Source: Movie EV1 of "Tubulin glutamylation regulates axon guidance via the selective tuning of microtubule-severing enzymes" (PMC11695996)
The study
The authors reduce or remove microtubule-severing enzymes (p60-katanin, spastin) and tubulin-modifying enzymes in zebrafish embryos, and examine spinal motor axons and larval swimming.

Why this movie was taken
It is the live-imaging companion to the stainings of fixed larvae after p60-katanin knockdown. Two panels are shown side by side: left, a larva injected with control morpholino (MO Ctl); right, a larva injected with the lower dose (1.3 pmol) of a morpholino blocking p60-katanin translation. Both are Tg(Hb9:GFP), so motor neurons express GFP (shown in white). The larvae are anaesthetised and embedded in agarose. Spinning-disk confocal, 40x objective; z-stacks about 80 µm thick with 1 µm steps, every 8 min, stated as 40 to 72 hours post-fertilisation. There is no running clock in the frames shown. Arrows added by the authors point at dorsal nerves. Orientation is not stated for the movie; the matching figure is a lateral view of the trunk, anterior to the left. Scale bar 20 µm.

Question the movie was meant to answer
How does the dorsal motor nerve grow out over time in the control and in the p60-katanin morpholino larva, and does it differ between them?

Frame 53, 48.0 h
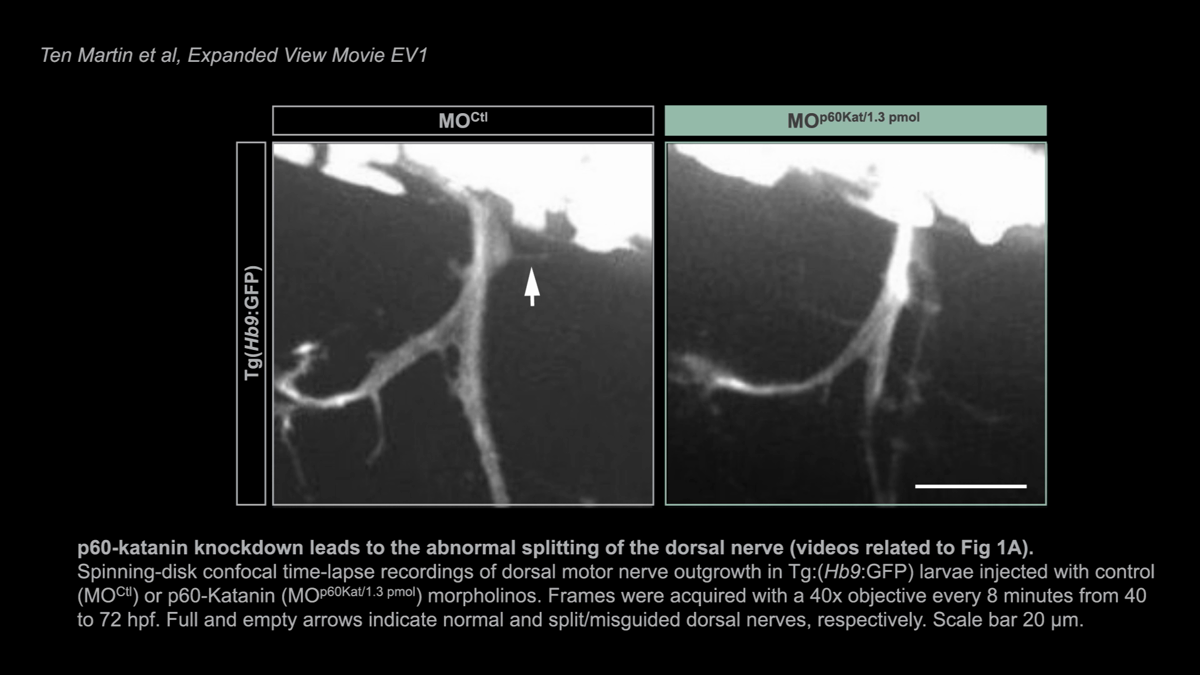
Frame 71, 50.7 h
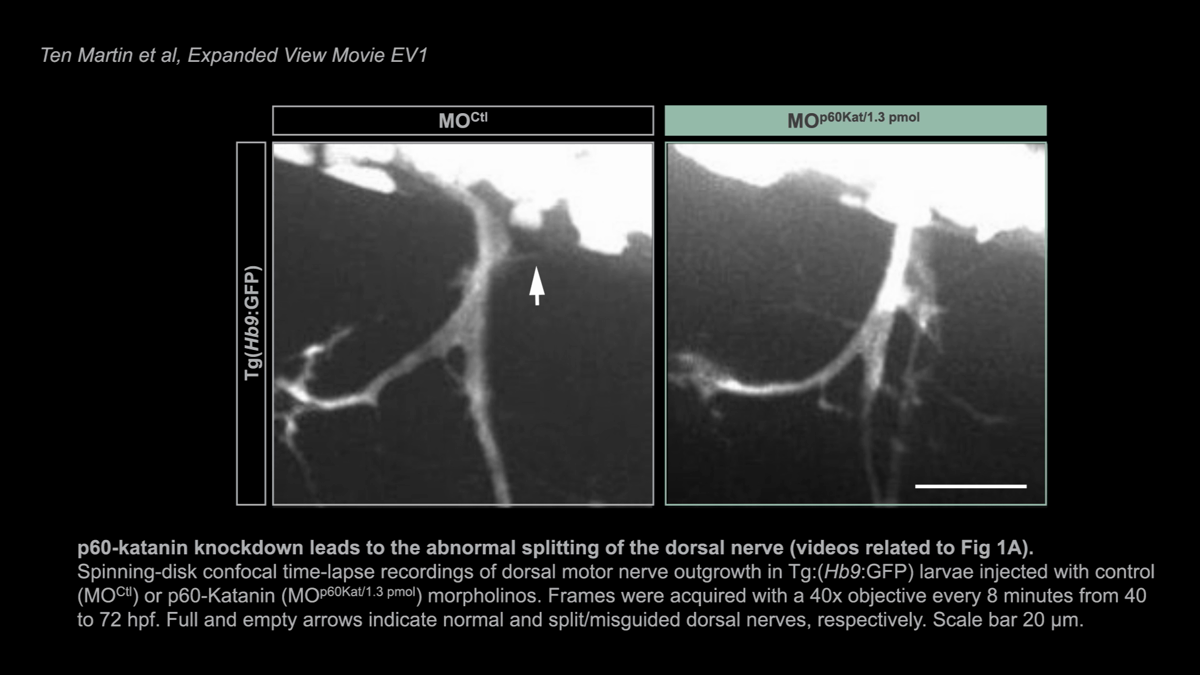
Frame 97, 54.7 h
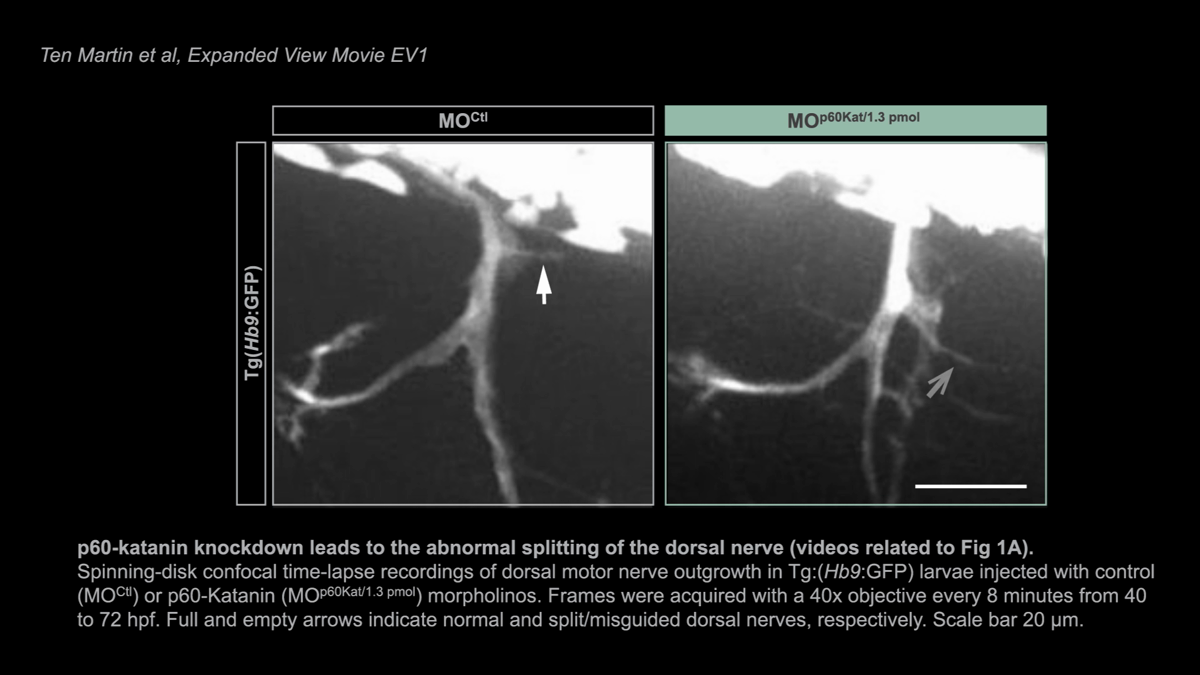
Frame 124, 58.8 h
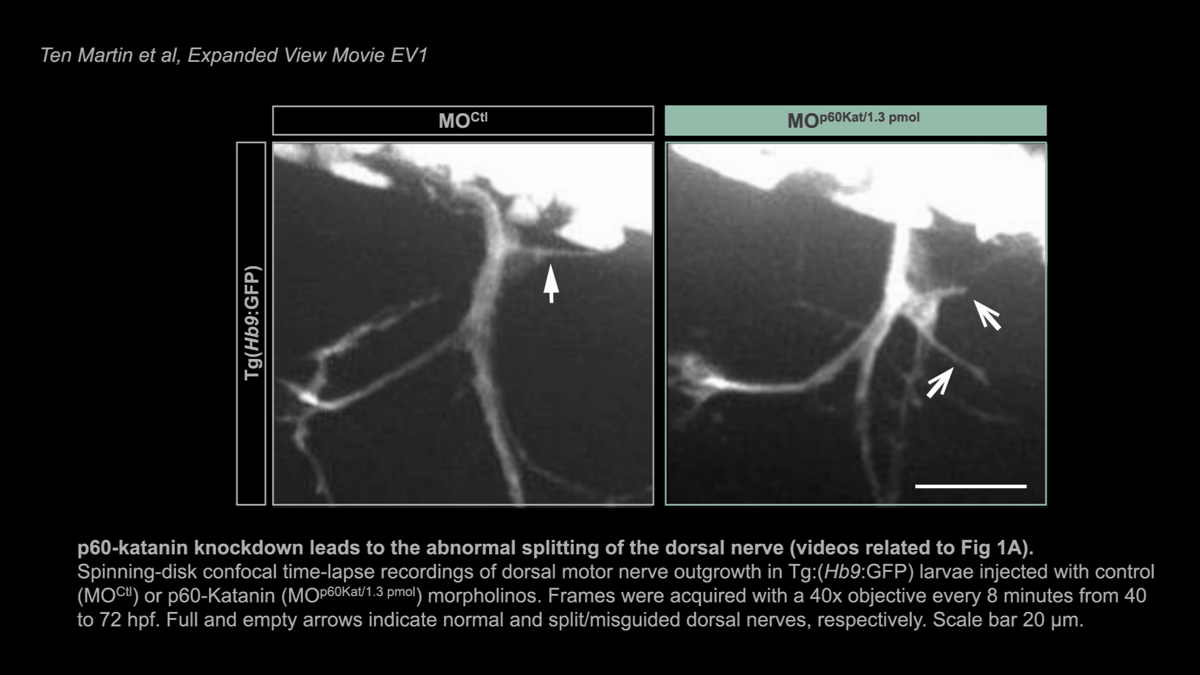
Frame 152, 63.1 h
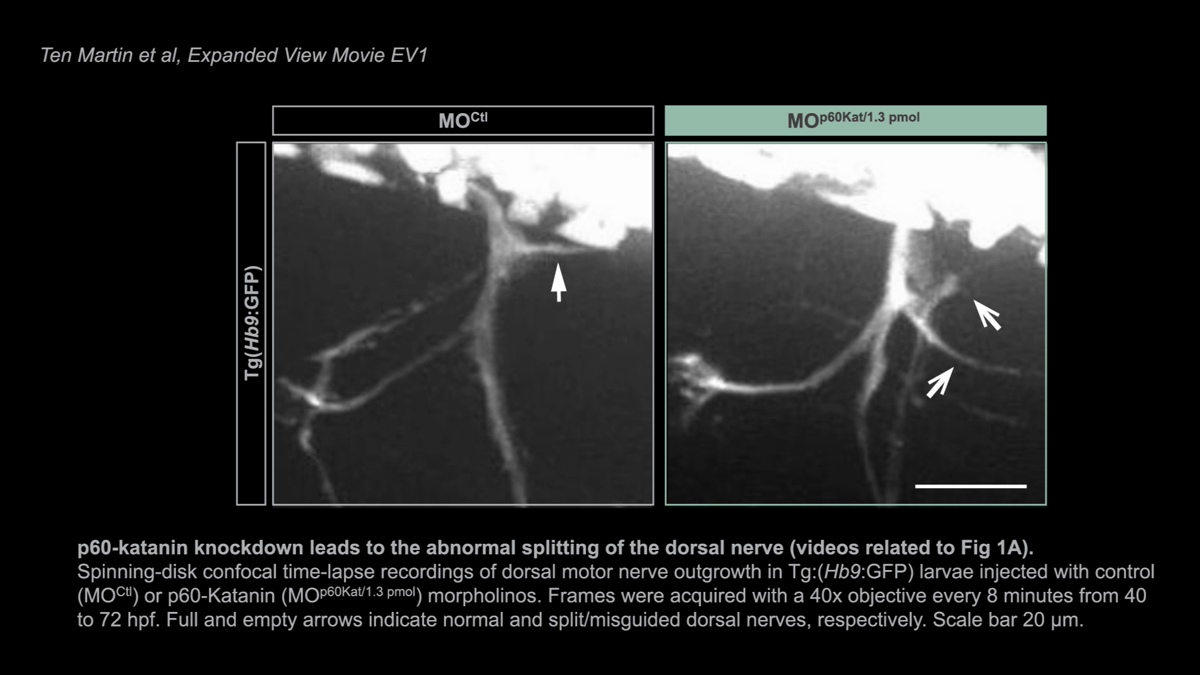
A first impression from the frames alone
A recurrent branch retraces toward its own root, appears to close a loop, then becomes beaded and discontinuous. Frames: a branch from the far end of the curved fascicle is seen by 49-50 h, runs back nearly parallel to its parent by 56.4-59 h, and appears to touch the root by 60-62 h. From about 68 h its half near the root is faint and broken into spots, while its distal half stays bright. Inference: it may follow a muscle or septal edge to innervate fibres between the two, with pruning of the part near the root, or it may become beaded as synapses form. Growth back to the parent nerve is surprising if axons only move outward. A depth shift or bleaching could mimic the late gap.

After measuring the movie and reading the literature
Axon branch follows the muscle-block boundary, not its root
In one control fish, a side branch at the tip of the rostral motor nerve grows back up at a slant and seems to close a loop with the nerve root, but fixed control larvae show the same branch beside the boundary between muscle blocks, where motor axons are known to run, and selective loss of its last part is not established.

What cannot be shown comes first. The movie is a projection of an 80 µm stack, so whether the branch touches the root is untestable, and there is no septum or synapse marker. The live case is one segment of one control larva.

In that segment, the rostral motor nerve curves away from the common root. A side branch leaves its tip and grows back at a slant towards the spinal cord, nearly parallel to its parent (30 versus 31 degrees). After drift correction the growth is plain: a stump by frame 54, rapid advance around frames 96-104, and a faint strand reaching towards the root from about frame 132. The first reader saw a real branch.

The later breaking-up is less certain. Spots are already present at about frame 132, so they do not begin at 68 h. Whether they are the same spots throughout is only weakly supported (r = 0.57, against a best shifted value of 0.61). The near-root part was always faint. Its ratio to the distal part stays at 0.09-0.11, but its ridge height falls to 0.41 of peak, more than elsewhere, and the middle becomes spottier. The parent nerve fades by nearly half too, and one zone looks weaker partly because its ridge becomes two. So selective withdrawal is not shown, nor fully excluded. The clock is doubtful: 106 distinct control images at 8 min would be 14 h.

What is the branch? The paper's fixed controls answer best. A thin GFP branch runs from the rostral nerve end towards the root, close beside the dotted lateral myoseptum, in 4 of 4 whole segments of Fig EV1A and 2 of 2 of Fig 1A, counted by eye. It is not clear in the small control panels of Figs 4D, 5A and 6A. In the movie a second branch leaves the same point downwards, as the other arm of the chevron predicts, and EV2 shows descending branches in at least 2 control segments; its dorsal region is saturated. A review states that motor axons near the surface run along segment boundaries and form myoseptal synapses on slow fibres. I think (about 85%) this is routine innervation beside the septum, and that the apparent return to the root reflects slanted segment geometry. That branch and root lie at different depths, and that the spots are synapses, are inferences.

The paper images this branch without describing it in the passages searched. Its absence from the single katanin segment of EV1 is no evidence of a phenotype, since fixed morphants can show it. What is left as new is only the timing of one such branch.

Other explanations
These are not all exclusive. 1. Selective pruning of the near-root part, about 8%. For: strand at 0.41 of peak, more than elsewhere. Against: near/distal ratio flat at 0.09-0.11; strand still detected at the end; and all 6 whole fixed control segments keep a branch reaching towards the root at 72 h.
2. Dimming or focus shift explains the late gap, about 30%, compatible with the best explanation. For: parent nerve and background also fade. Against: the mid part rises relative to the distal part, and the end of the branch changes shape. Depth shift is untested.
3. Real contact with the root, about 7%. For: the line reaches the root in projection in the movie and in fixed controls. Depth untested.
4. Non-motor process, under 5%: it is Hb9:GFP-positive and continuous with the motor nerve.
5. Registration or duplicate-frame artefact, under 2%: growth spans tens of distinct images and is seen unregistered.

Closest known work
Nearest: PMC4644285 (passages opened), review: near the body surface motor axons run along segment boundaries forming myoseptal synapses on slow fibres. Same: route and likely target. Left over: only the timing of one such branch, seen live; not a new phenomenon.
PMC6141775 (passages opened): same type of Hb9:GFP movies, rostral nerve choice at the horizontal myoseptum, highly stereotyped in controls. Differs: passages read do not describe the later branch.
PMC13732476 (passages opened): tenascin-n lies along vertical myosepta; a possible substrate, not this branch.
PMC11695996 (source, opened): the same branch in fixed controls, unremarked.

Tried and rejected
Threshold tip tracking (jumped between 81 and 140 px), replaced by ridge profiles and sustained-signal times. Bead persistence as firm evidence: dropped after the shift test. Selective pruning: not supported by the near/distal ratio, though ridge height leans that way. Main ventral nerve as dimming reference after frame 150: it drifted off the fixed path (down to 1.7). Scale bar: automatic detection failed three times. EV2 as a repeat: saturated.

